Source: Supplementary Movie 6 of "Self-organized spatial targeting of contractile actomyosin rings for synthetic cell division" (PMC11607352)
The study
The authors enclose purified proteins in giant unilamellar vesicles (cell-free lipid containers): actin, the bundler fascin, the motor myosin II, and the bacterial proteins MinD and MinE, which use ATP to bind and leave membranes. They ask how the two protein systems act on each other and on the vesicle.

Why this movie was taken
It follows one vesicle made at the higher fascin/actin ratio (0.5): 4 µM actin, 2 µM fascin, 0.05 µM myosin II, 3 µM MinD, 3 µM MinE, 5 mM ATP and 50 g/L Ficoll70 as crowder, with inside and outside osmolarity matched. Actin is linked to the membrane by biotin-neutravidin. Confocal images; left, EGFP-MinD (green); middle, ATTO647-actin (magenta); right, merge. The frames look like projections of a stack, but this is not stated for the movie. The printed clock runs from 0 to 16 min 43 s over 56 frames, about 18 s apart. Scale bar 10 µm.

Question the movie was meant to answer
How are MinD and actin distributed over time in this vesicle, and does the vesicle's shape change or stay the same?

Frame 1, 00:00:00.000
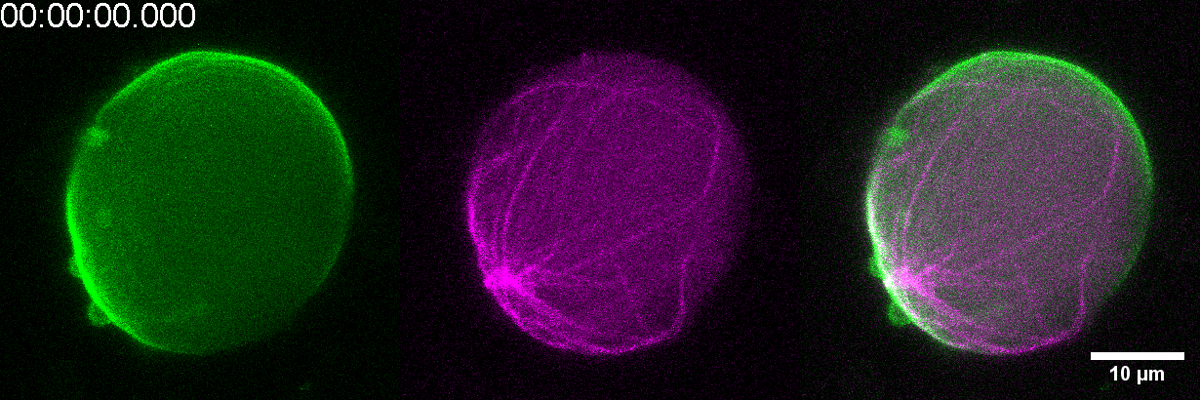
The vesicle is a cell-free container in which two ATP-driven protein systems share one membrane. ATP-bound MinD dimerises and binds the lipid. MinE then joins it, triggers hydrolysis and releases it to the lumen, where it reloads with ATP. In other reconstitutions inside vesicles this cycle produces pulsing, circling waves or pole-to-pole oscillations (PMC6823393). Fascin crosslinks actin into stiff parallel bundles, myosin II can slide and gather them, and biotin-neutravidin ties them to the membrane. The movie asks whether MinD keeps redistributing, whether it moves the actin, and whether the two together deform the vesicle.

At the start, actin is already strongly polarised. Long bundles converge on one dense, aster-like focus at the membrane and curve away along the vesicle surface, consistent with myosin having drawn them together, though the motor is unlabelled. MinD is also uneven: it is densest along the membrane flanking the focus, with a second enriched stretch on the far side and little on parts between, while much remains in the lumen. One frame cannot tell whether this is a passing wave or a fixed pattern. The vesicle, about 33 µm across, is nearly round with a slightly flattened shoulder. Small MinD-containing buds without obvious actin sit outside near the focus, possibly excess membrane.

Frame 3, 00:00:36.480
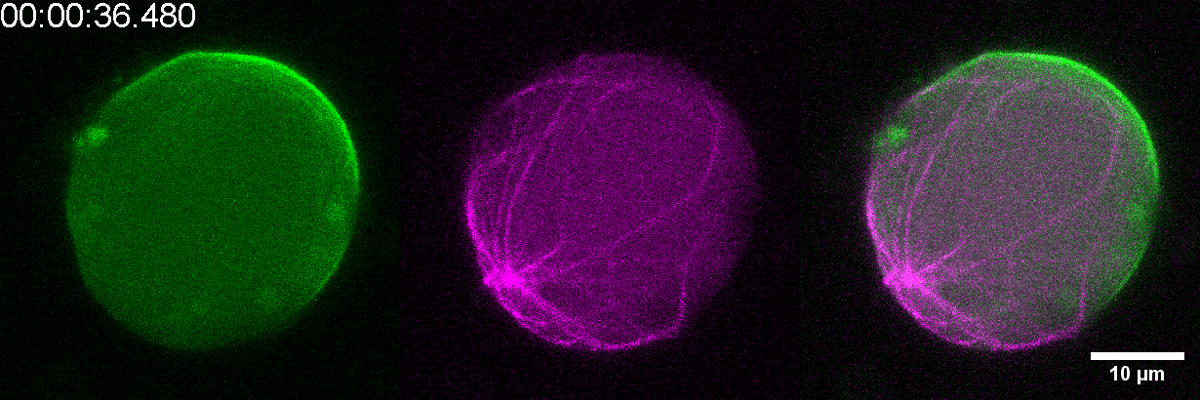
MinD has cleared the membrane beside the actin focus, so its opening distribution was a moment in a cycle, not a fixed pattern. The loss is graded: at 18 s the MinD band is dimmer and has shortened from its lower end, and by 36 s almost none remains there. Over the same time, MinD strengthens on the far side and extends further down that flank. This fits MinE-stimulated hydrolysis releasing MinD on one side while reloaded MinD binds the other, though half a cycle cannot separate a pole-to-pole oscillation from a travelling wave.

Actin does not follow: the focus and main bundles keep their places, probably held by fascin and the membrane links, with only small bundle shifts.

The membrane does respond. The buds change from two to one larger one plus a remnant, then disappear as MinD leaves, while the MinD-rich far side bulges slightly and the shoulder flattens. Bound MinD may promote budding by changing membrane area or curvature, with buds reabsorbed on its release, but they could also have moved out of view.

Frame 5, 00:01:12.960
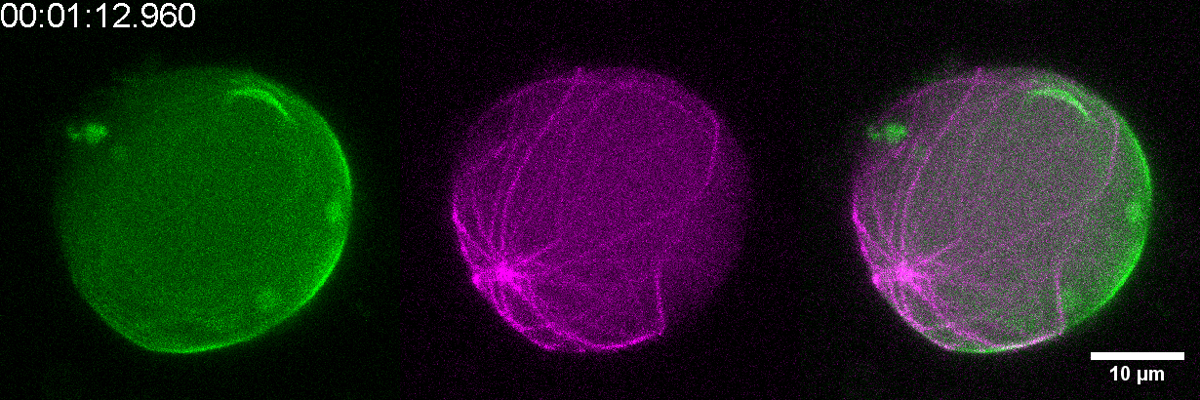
The MinD wave has moved on around the vesicle. By 55 s MinD has thinned into a weak, diffuse band at the far side, and by 73 s it lines the adjoining flank and the lower membrane, faintly reaching the membrane by the actin focus. With the earlier clearing beside the focus, this order favours a wave circulating along the membrane over a simple pole-to-pole oscillation, probably with MinE releasing MinD at the rear while reloaded MinD binds ahead. MinD and actin bundles now overlap along the lower rim, but in projection this cannot show whether MinD binds under the bundles or only between them.

The membrane changes with it. The far side's angular shoulder rounds off as MinD leaves, the newly coated flank flattens, and the vesicle goes from slightly tall to slightly wide. A sharp MinD-rich crescent also appears inside the outline at the far side, perhaps a membrane fold or bulge, or only a bound patch seen obliquely.

The actin aster keeps its focus while its bundles shift slightly, probably carried by the deforming membrane.

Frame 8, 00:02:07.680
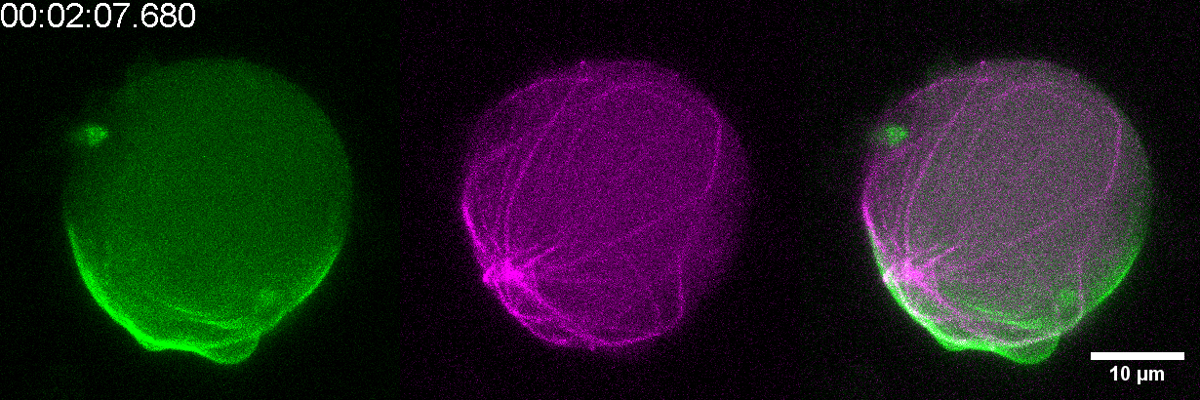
MinD has refilled the membrane around the actin focus, dense there again from about 91 s, roughly a minute after it cleared, so the rim pattern has made about one circuit. Its rear empties first on the far side, where the crescent is dimmer but still distinct at 91 s and gone by 109 s. The adjoining flank then thins from its upper end, while the front climbs past the focus and MinD becomes densest beside it. This supports a circulating wave.

The membrane buds again as MinD accumulates: a slight bulge at 109 s grows within 18 s into a lobe several micrometres wide and about 1.5-2 µm high, with a second, smaller swelling nearer the focus. This recurrence strengthens the link between bound MinD and budding. MinD lines the lobe, but actin bundles run across its base without obviously entering, so membrane probably lifts away between actin attachments. MinD-rich lines inside the outline may be folds or the lobe's edge in projection.

The aster stays anchored, with only small bundle shifts near the lobe.

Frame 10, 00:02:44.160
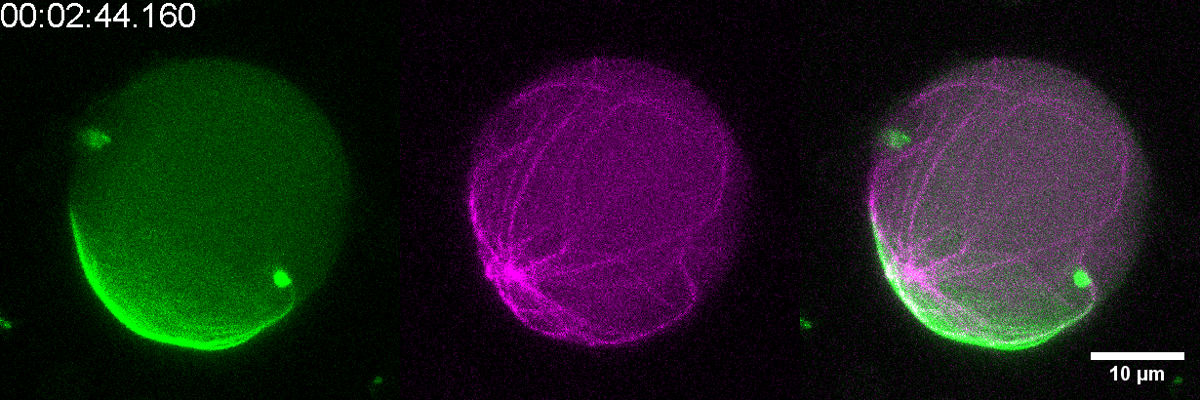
The MinD wave is now narrowing onto the membrane around the actin focus because its rear moves faster than its front. The trailing flank empties by 2:26, probably as MinE drives release, while MinD beside the focus gets denser and its leading edge creeps only slightly further past it.

The lobe broadens and flattens by 2:26 and is gone by 2:44, with its inner lines merging into a smooth, round contour, yet MinD still coats that membrane densely. Buds therefore need not wait for MinD to leave before being reabsorbed. Uneven binding near the moving edge, or a shift in membrane tension, may matter more than the amount bound. The vesicle's outline also narrows by about 2% in these 36 s, as if some membrane were taken out of the visible surface.

On the cleared side, a compact, MinD-rich spot appears within one 18 s step, at the end of a thin MinD line that follows the kinked end of a curved actin bundle. It is separate from a fainter round patch that has sat about 1.5-2 µm away since the first minute and now dims with the wave. The spot may be a small bud or retracted piece of membrane that retains MinD, or an aggregate.

The aster stays anchored; its finer spokes shift and that curved bundle is bent near the spot.

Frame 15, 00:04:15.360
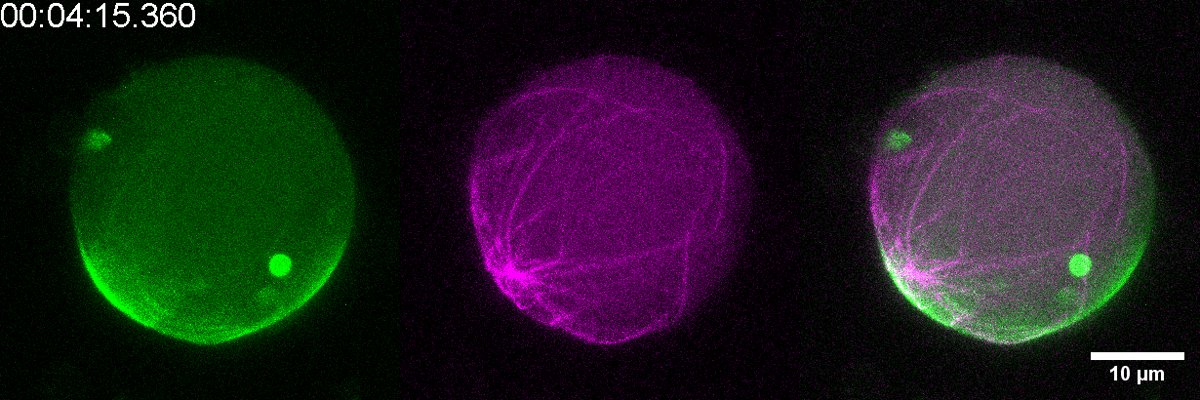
MinD now spreads back onto the flank its wave had just cleared instead of continuing past the actin focus. From about 3:20 faint MinD appears on that opposite flank, and by 3:57 it has spread upward there, while the focus-side band pulls back from its upper end and becomes thinner and narrower. The membrane nearest the focus nevertheless stays densely coated. This weakens my steadily circulating wave, but it is not a clean side-to-side oscillation either, because the focus side never empties. Probably MinE trims the edges of the focus-side band and the released, reloaded MinD binds the depleted flank.

The compact spot enlarges and becomes round, about 2.5 µm across, as its MinD line fades. It stays bright through the redistribution, so it is probably a small bud or internal vesicle partly uncoupled from the main cycle; an aggregate remains possible. Two fainter round patches behave differently: they brighten as MinD returns to their flank, so their membrane still exchanges MinD with the wave.

As MinD recoats the flank, its contour fills out slightly and the neighbouring curved actin bundle straightens, probably following the membrane. The aster stays anchored.

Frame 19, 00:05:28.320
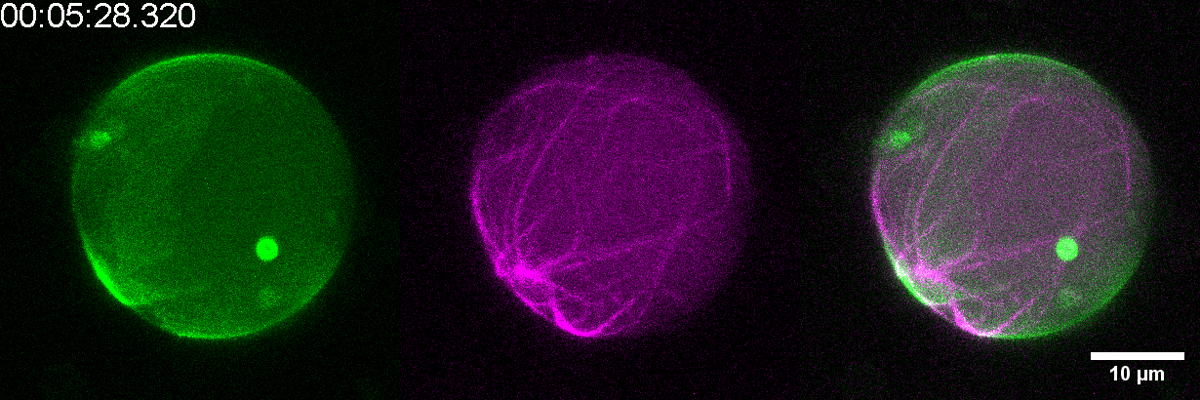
MinD is now travelling over the vesicle's face, along a lane between actin bundles. From about 4:34 a faint sheet leaves the dense band at the actin focus and climbs toward the far side; it fills the middle of the lane by 4:51, nears its far end by 5:10, and by 5:28 the far-side membrane lights up. The sheet's sharp edges lie along actin bundles, so membrane-tied bundles probably act as barriers that steer MinD, or mark creases that do. A wave on this path is almost invisible at the rim, which could explain why MinD seemed to turn back there. Meanwhile the flank opposite the focus mostly empties. The band beside the focus persists, so release is uneven, perhaps because of local MinE levels or membrane geometry.

Actin rearranges more than before. A dense, curved bundle builds at the vesicle's lower end, and the bundle on the opposite flank shifts toward the focus. Between focus and curved bundle the contour flattens, and MinD-lined streaks run inward, probably shallow folds. Membrane movement or myosin pulling could explain this; partial rotation could contribute, since the compact MinD spot also drifts about 2 µm. The aster nevertheless stays focused.

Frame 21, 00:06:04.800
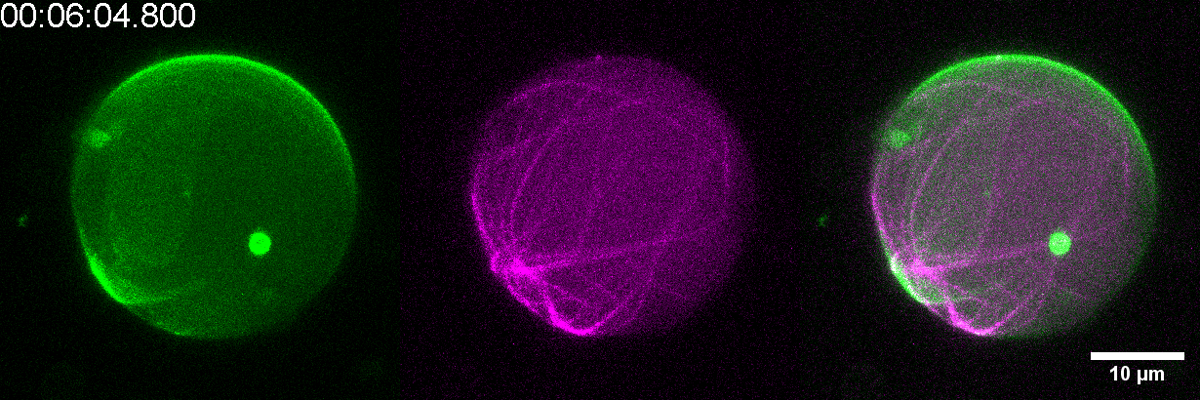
MinD is again travelling from the far side down the flank opposite the focus, the same rim direction as in the first minute. The MinD-rich front advances roughly 9-10 µm in 36 s, about 0.25 µm/s, while MinD along the lower membrane dims and has mostly gone by 6:05. Release there probably supplies MinD for the new binding. The sheet between the actin bundles keeps filling and joins the far-side coat, so this front looks like a continuation of the wave that crossed the face rather than a switch to stable side-to-side oscillation.

MinD beside the actin focus does not join this turnover. Its band persists and extends inward as a clearer curved line where the contour is flattened, suggesting a fold that either holds MinD or shows coated membrane edge-on. Slow local release by MinE is another possibility.

The vesicle stays nearly round. Actin keeps its focus and lower curved bundle, while a long spoke across the vesicle looks straighter and more distinct. The compact MinD spot stays bright and drifts about 1 µm nearer that spoke, though projection cannot show whether they touch.

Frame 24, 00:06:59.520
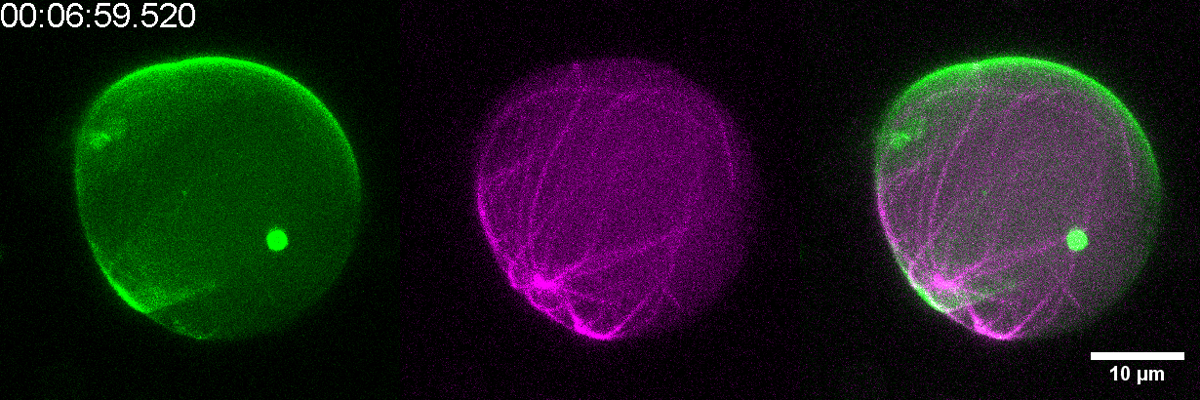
MinD is now holding and broadening its cap more than travelling. The sheet between the actin bundles empties by 6:23, from its focus end first, so the pulse that crossed the face has ended up in the far-side cap. The cap stays densely coated, while its front creeps only slightly down the opposite flank. From 6:41 MinD also strengthens on the shoulder toward the actin focus and extends thinly down that flank, while the lower membrane stays nearly empty. Probably binding outpaces MinE-driven release in the cap for now, though a wave moving over the hidden surface would look similar.

The actin focus moves about 2.5-3 µm along the lower membrane, and the curved bundle below it, the compact MinD spot and an actin mark at the far side shift in the same rotational sense. This suggests partial vesicle rotation, with the aster still attached, rather than actin sliding alone.

The vesicle also deforms: the MinD-coated shoulder toward the focus bulges by about 1-1.5 µm beyond the mean outline, with a shallow dent beside it, and the focus-side flank below straightens, leaving the vesicle slightly egg-shaped. The persistent MinD band by the focus moves with that flank, and its inward line becomes a straighter wedge, supporting a membrane fold.

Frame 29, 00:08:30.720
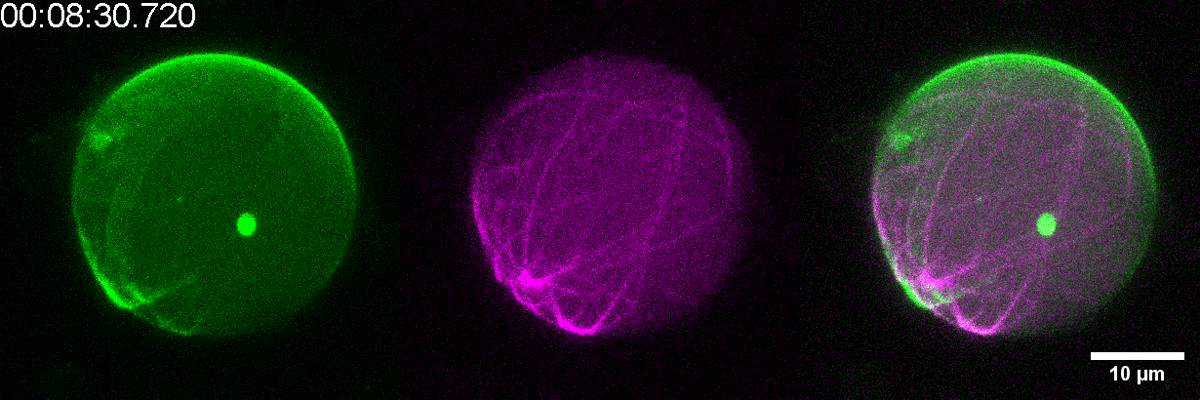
MinD is holding its far-side cap rather than travelling: over 91 s its front shows no comparable advance down the opposite flank, and the lower membrane stays nearly empty. Binding and MinE-driven release may be near balance there, although hidden membrane could still be exchanging MinD.

The coated membrane nevertheless changes shape quickly. The shoulder toward the focus stays bulged, with its shallow dent, until 7:36. At 7:54 the bulge shifts toward the top of the cap, a depression appears on the cap's other side, and by 8:12 the cap is smoothly round. During that switch the bulging half of the rim brightens by about 60% for one frame and then fades to its old level or below. Either MinD briefly bound more there or folded coat overlapped along the line of sight, so the movie cannot say whether MinD drove the collapse; local tension, spare membrane or actin attachments could also matter.

From 7:54, a faint curved MinD band emerges on the focus-side face, roughly following an actin bundle. It could be a shallow fold along the bundle or a new wave edge. MinD by the focus condenses into a sharper, hooked band.

The aster stays focused while it and the lower bundle shift about 1.5-2 µm. The compact MinD spot drifts nearly 4 µm, so it does not appear rigidly tied to the aster.

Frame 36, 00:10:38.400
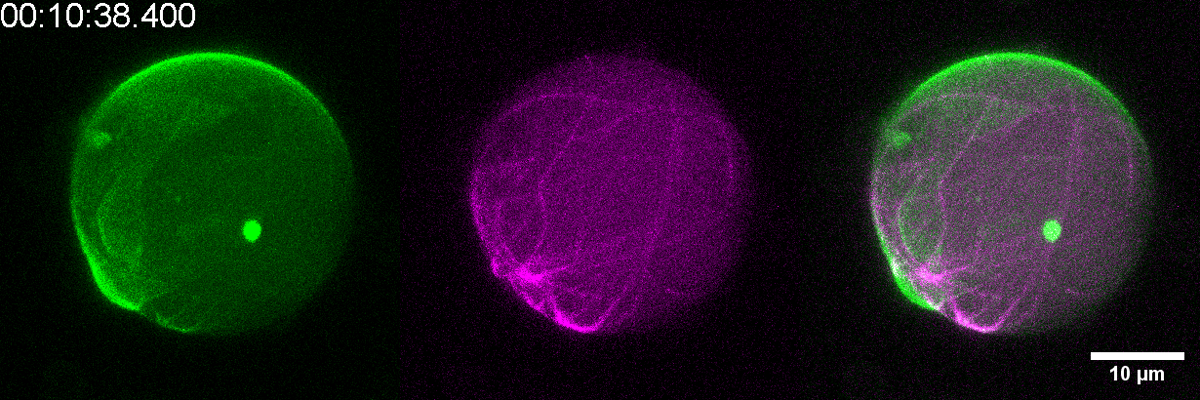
MinD has resumed a slow advance, spreading from its far-side cap over the face toward the actin focus while its coat retreats on the opposite flank, by about 5 µm between 8:49 and 9:07. The narrow band of 8:30 fills into a broad sheet by 9:43, so it was more than a shallow fold. Probably MinE-driven release on the opposite flank supplies the new binding. The sheet's inner edge lies along a long actin bundle and stays sharp, as in the earlier face-crossing sheet, so the bundle probably holds back the front or marks a crease that does.

As MinD accumulates beside the focus, a coated lobe rises by 9:07, enlarges until about 10:20 and partly flattens by 10:38. Actin stays across its base, again suggesting that membrane lifts between attachments. The inward hook fades as the lobe subsides, perhaps as a fold opens.

The neighbouring bundle goes from a smooth arc to a kinked one, probably bent by the deforming membrane, though myosin pulling is possible. The aster now holds position, so the earlier drift has largely stopped.

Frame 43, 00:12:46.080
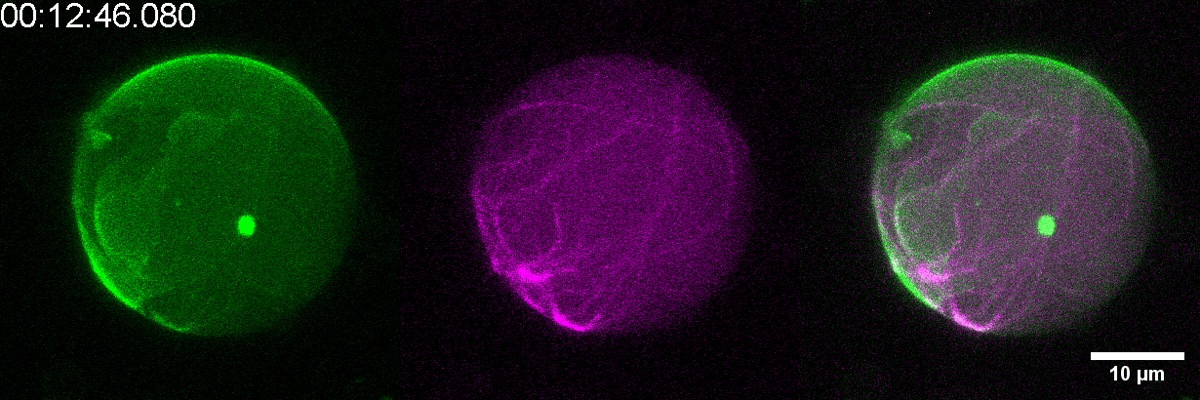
MinD is now breaking its broad sheet into separate domains instead of carrying it forward as one front. The sheet first becomes fainter and less sharply edged. From about 11:33 MinD thins between the far-side cap and the focus-side membrane, and by 11:51 a clear gap has opened there. The rounded patch beside the focus regains a sharp rim and lies between two actin arcs, and a faint patch with a curved edge remains on the face, so bundles probably help divide the MinD-coated membrane into compartments. Probably MinE drives release locally in the gap while binding continues on either side. The cap itself turns over: its middle dims by about a third from 11:33 to 12:09 and has recovered by 12:46.

The coated lobe beside the focus flattens by 10:56 and does not return when MinD strengthens there again, so MinD accumulation alone does not guarantee a lobe. The vesicle is left nearly round. A small MinD-rich body just outside the focus-side flank brightens at 10:56 and fades by 12:27; it may be a protrusion or a neighbouring piece of membrane.

The aster stays put, but the kinked bundle separates into a short arc beside the focus and a more oblique strand, perhaps through myosin pulling or membrane relaxation.

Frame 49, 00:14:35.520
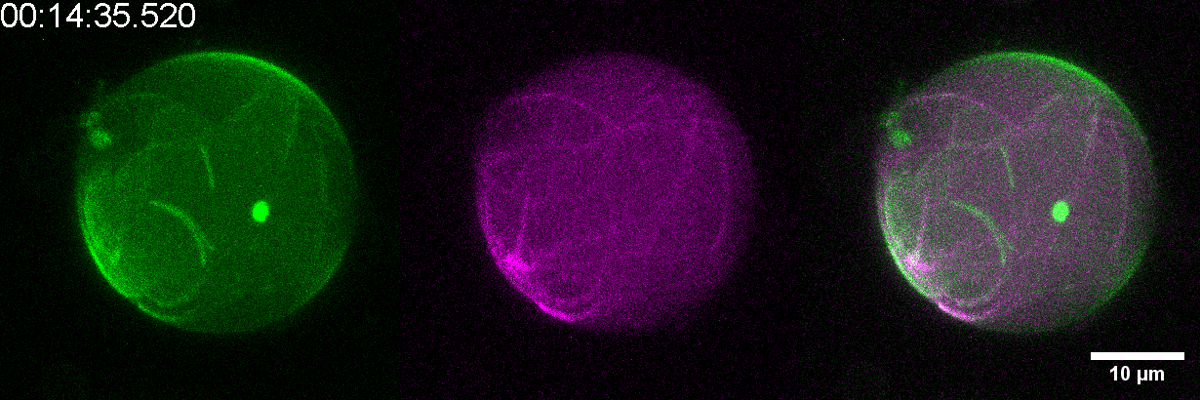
MinD is now gathering into narrow lines on the vesicle face while its far-side cap shrinks. A tiny MinD spot that has sat on the face for minutes becomes a short dash by 13:59, and by 14:17 a curved line several micrometres long occupies that area. A second, straighter line appears by 14:17, and both sharpen by 14:35. Such rapid, thin enrichment could reflect shallow folds that stack coated membrane, or MinD binding along creases. A fainter line on the opposite flank follows an actin bundle, but the two brightest have no actin partner, so bundles cannot explain them.

The cap first creeps down the opposite flank until about 13:40. Between 14:17 and 14:35 it empties abruptly at its focus-side end and draws back on the opposite flank, while a separate faint MinD patch appears lower on that flank. The band by the focus weakens too, so release is briefly outrunning binding at several sites.

MinD-rich bodies just outside the upper focus-side flank regroup into small rounded buds, yet the vesicle stays nearly round. The aster and lower bundle shift about 2-2.5 µm together; the arc beside the focus is replaced by a straight spoke. The compact MinD spot drifts separately, again arguing against purely rigid in-plane rotation.

